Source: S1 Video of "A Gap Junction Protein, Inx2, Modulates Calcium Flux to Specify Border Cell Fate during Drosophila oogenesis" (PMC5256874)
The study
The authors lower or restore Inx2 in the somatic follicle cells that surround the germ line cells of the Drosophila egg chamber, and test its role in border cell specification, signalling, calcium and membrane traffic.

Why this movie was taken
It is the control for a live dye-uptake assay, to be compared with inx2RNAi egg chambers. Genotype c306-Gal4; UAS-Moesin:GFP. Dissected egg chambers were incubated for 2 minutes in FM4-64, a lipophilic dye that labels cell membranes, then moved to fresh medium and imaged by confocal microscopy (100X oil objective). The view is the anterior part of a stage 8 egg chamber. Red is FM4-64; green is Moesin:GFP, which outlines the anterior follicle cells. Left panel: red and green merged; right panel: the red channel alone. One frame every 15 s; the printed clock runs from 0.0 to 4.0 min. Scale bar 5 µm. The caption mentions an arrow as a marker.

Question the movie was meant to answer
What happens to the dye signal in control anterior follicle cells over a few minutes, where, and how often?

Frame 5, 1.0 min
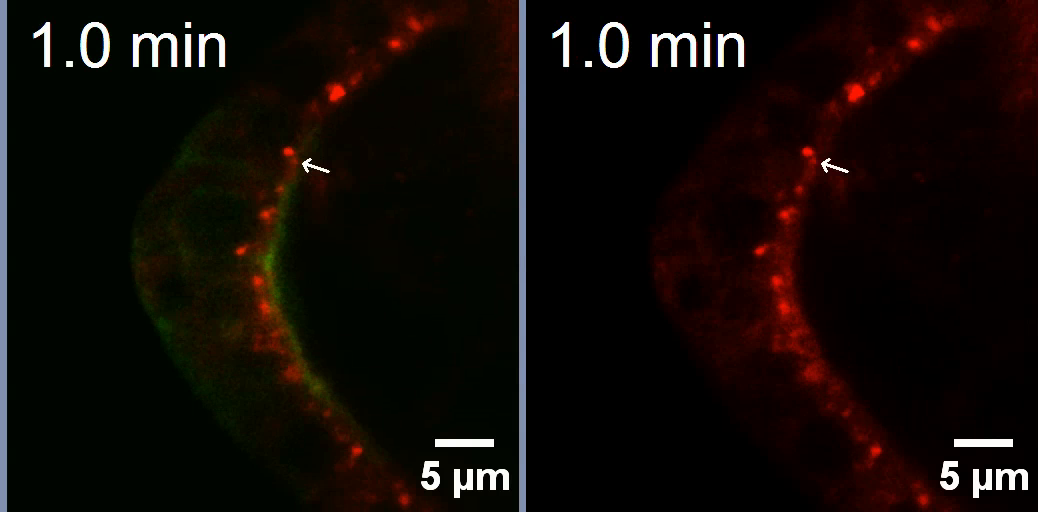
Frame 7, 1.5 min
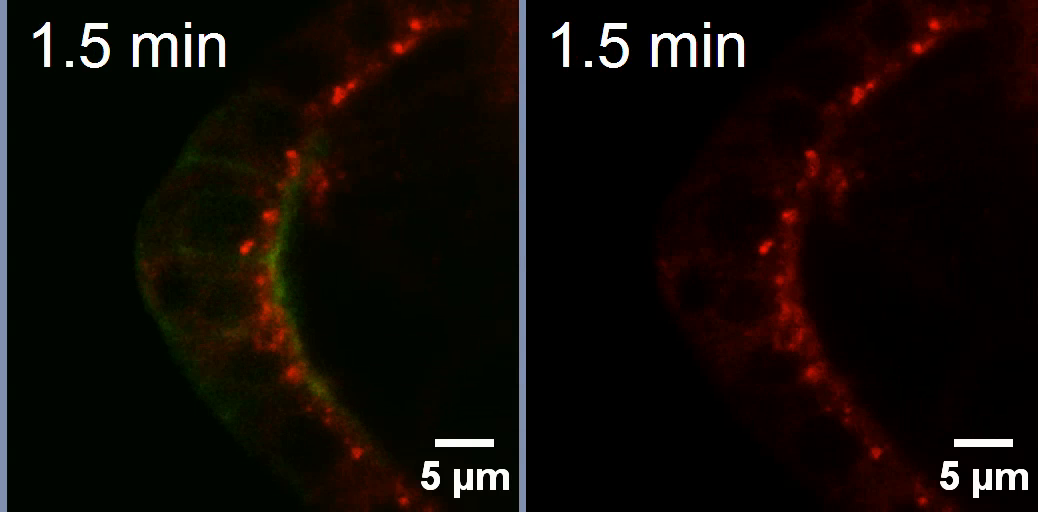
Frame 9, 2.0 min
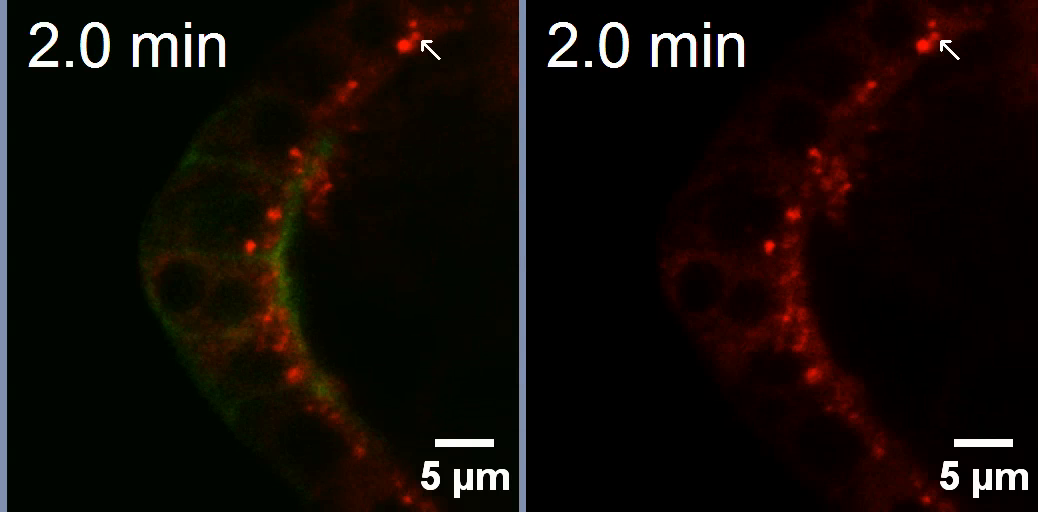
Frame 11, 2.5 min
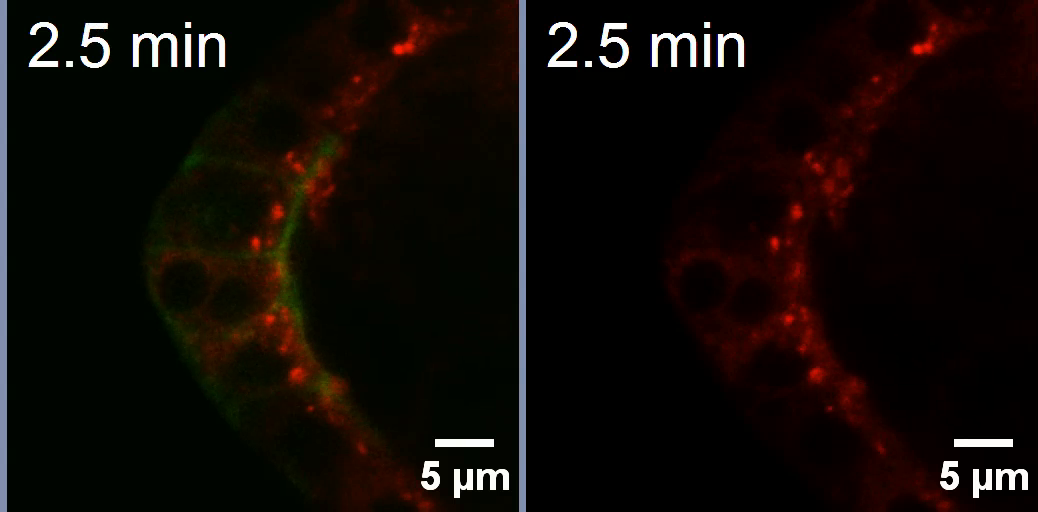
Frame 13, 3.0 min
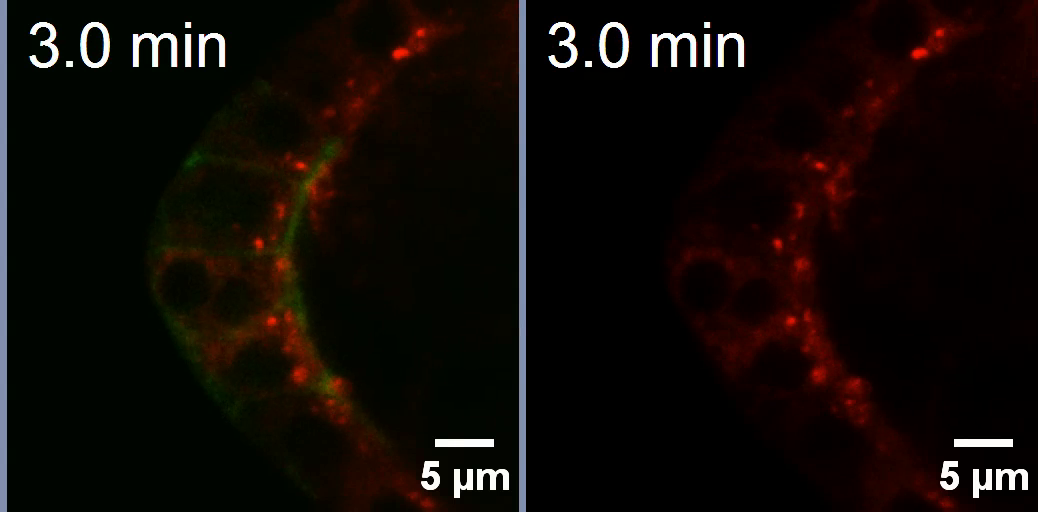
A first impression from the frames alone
A local dye cluster appears across the interface, exactly opposite a follicle cell border. Seen: a faint patch at 1.0 min becomes a granular cluster several micrometres across by 1.5-2.5 min, then contracts to a smaller body with a streak running along or into the germ line side by 3.3-4.0 min. The rest of the nurse cell margin shows no similar cluster at this time. It faces the follicle cell corner where touching puncta become one. Inference: this could be nurse cell endocytosis at a specialised contact, interdigitated microvilli, dye trapped in a pocket between the two tissues, or the edge of a nurse cell-nurse cell boundary entering the plane, which the late streak favours. Matching positions on both sides raise the untested idea of membrane exchange across the interface.

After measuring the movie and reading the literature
Dye patch probably slides into view beside nurse cells
In one movie of a fly egg chamber a granular patch of membrane dye shows up on the germ line side of the surface cell layer, but the imaged plane is changing at the same time, so it more likely came into view than formed; the depth images that would settle this are not published.

A patch of FM4-64 does show up on the germ line side of the follicle layer, once, in one stage 8 egg chamber. Whether it forms there cannot be tested from the published files: the neighbouring z planes are missing. My reading, at about 70%, is that it came into view.

What is seen. Beyond the Moesin:GFP line, dye covers nothing above threshold until 0.8 min, 0.6 µm2 at 1.0 min, 6.2-6.5 µm2 at 1.5-2.3 min and 3.0 µm2 at 4.0 min. S4A Fig prints the same patch without comment. It faces the upper follicle cell corner to about 1 µm, not exactly, and a smaller dye body faces the lower corner from about 2.3 min.

Why a plane change is likely. The follicle cells' green pattern, aligned and free of drawn arrows, falls to a correlation of 0.46 with frame 1; the inx2RNAi movie ends at 0.88. The upper lateral border doubles in contrast at 0.8-1.3 min, just as the patch appears. The apical line beside it broadens and sharpens again, and moves 1.5-2.4 µm toward a patch whose outer edge stays put, while follicle cell bodies hardly shift sideways. So much of the later 'contraction' is the follicle layer closing over the patch. Drift and tissue tilting would look alike.

What speaks against it. Onset takes 30-45 s although the plane changes gradually. Haze behind the patch does not rise at onset. The line at the tip also widens late, without a patch. One nucleus I took as entering the plane was already dark at frame 1. S2 has equally large short-term changes, though they do not add up.

What it is remains open. A nurse cell-nurse cell boundary is a candidate, since S11 and S6D Fig show one, dyed, meeting the follicle layer on the upper side and fading and returning. Follicle cytoplasm beyond the green surface is another: S2 has a faint fringe there from the start. Neither of the two other FM4-64 movies shows a comparable bright patch, but neither is a matched control.

The paper counts only follicle cell vesicles, plane by plane. EM found smooth nurse cell surfaces here at stage 8, and nurse cell membrane fragments inside stage 8 follicle cells are already published. Only minute-scale accumulation at follicle corners would be new, and one large and one small site in one drifting movie cannot support it. The authors' other planes would decide.

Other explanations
1. New uptake by the nurse cell at this site, about 15%. For: rapid onset, granular texture, dye pulse just before imaging; some stage 8 nurse cells have internal membrane puncta (PMC13079925). Against: same frames as the border sharpening; EM describes stage 8 nurse cell surfaces facing follicle cells as smooth and without invaginating vesicles (PMC9454453). Needs germ-line-only dynamin block: not available.
2. Dye in a pocket or among microvilli (an identity, compatible with plane change), about 15%. For: microvilli fill this space at stage 10 (PMC13199287). Against: the stage 8 EM.
3. Follicle cytoplasm beyond the GFP-marked surface, about 20%. For: green ends near y=140 and red continues above the patch; S2 shows a faint red fringe in the corresponding upper position. Against: the patch is 1.4-2.2 µm beyond the line and granular. Needs a second follicle membrane marker.
4. Membrane exchange across the interface at follicle corners, under 5%. For: a second smaller body at the lower corner (1 large + 1 small in 1 chamber). Against: no transfer event seen, 0 of 2 other movies.
5. Encoding, arrow or gain artefact, under 3%: present in both panels and S4A Fig.

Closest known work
Nearest: PMC13079925 (opened in passages). Control stage 8 follicle cells already contain small nurse cell membrane fragments, increasing in border cells at stage 9, and some stage 8 nurse cells have internal puncta. Same: membrane traffic at this interface and stage. Differs: genetic marker, transfer into follicle cells, no local dye patch. Left as new: only a possible minute-scale accumulation at follicle corners, untested.
PMC9454453 (opened): EM; smooth stage 8 nurse cell surface facing follicle cells, uptake seen at the oocyte.
PMC13199287 (opened in passages): nurse cell microvilli and E-cadherin spot junctions, stage 10.
PMC8330916 (opened in passages): gap junctions and follicle flattening; no FM4-64 passage found.
PMC11003677 (opened in passages): FM4-64 in yeast, not the ovary.
PMC2631599 (listing only): Inx2 apical between follicle and germ line cells.

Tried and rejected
Whole-frame correlation and shift tracking: contaminated by drawn arrows (a check failed to run); repeated arrow-free. Fixed-ROI intensity: follicle layer moves into the ROI; replaced by distance from the green line. First lateral border test hit its window edge; redone with a wider window. Nuclear darkness as a depth marker: mixed, one site dark from frame 1, others gradual, so not used. First S2 threshold scan did not cover the upper interface; redone there, finding a faint fringe. Global gain as cause rejected: left red mean only 10.8-12.5.

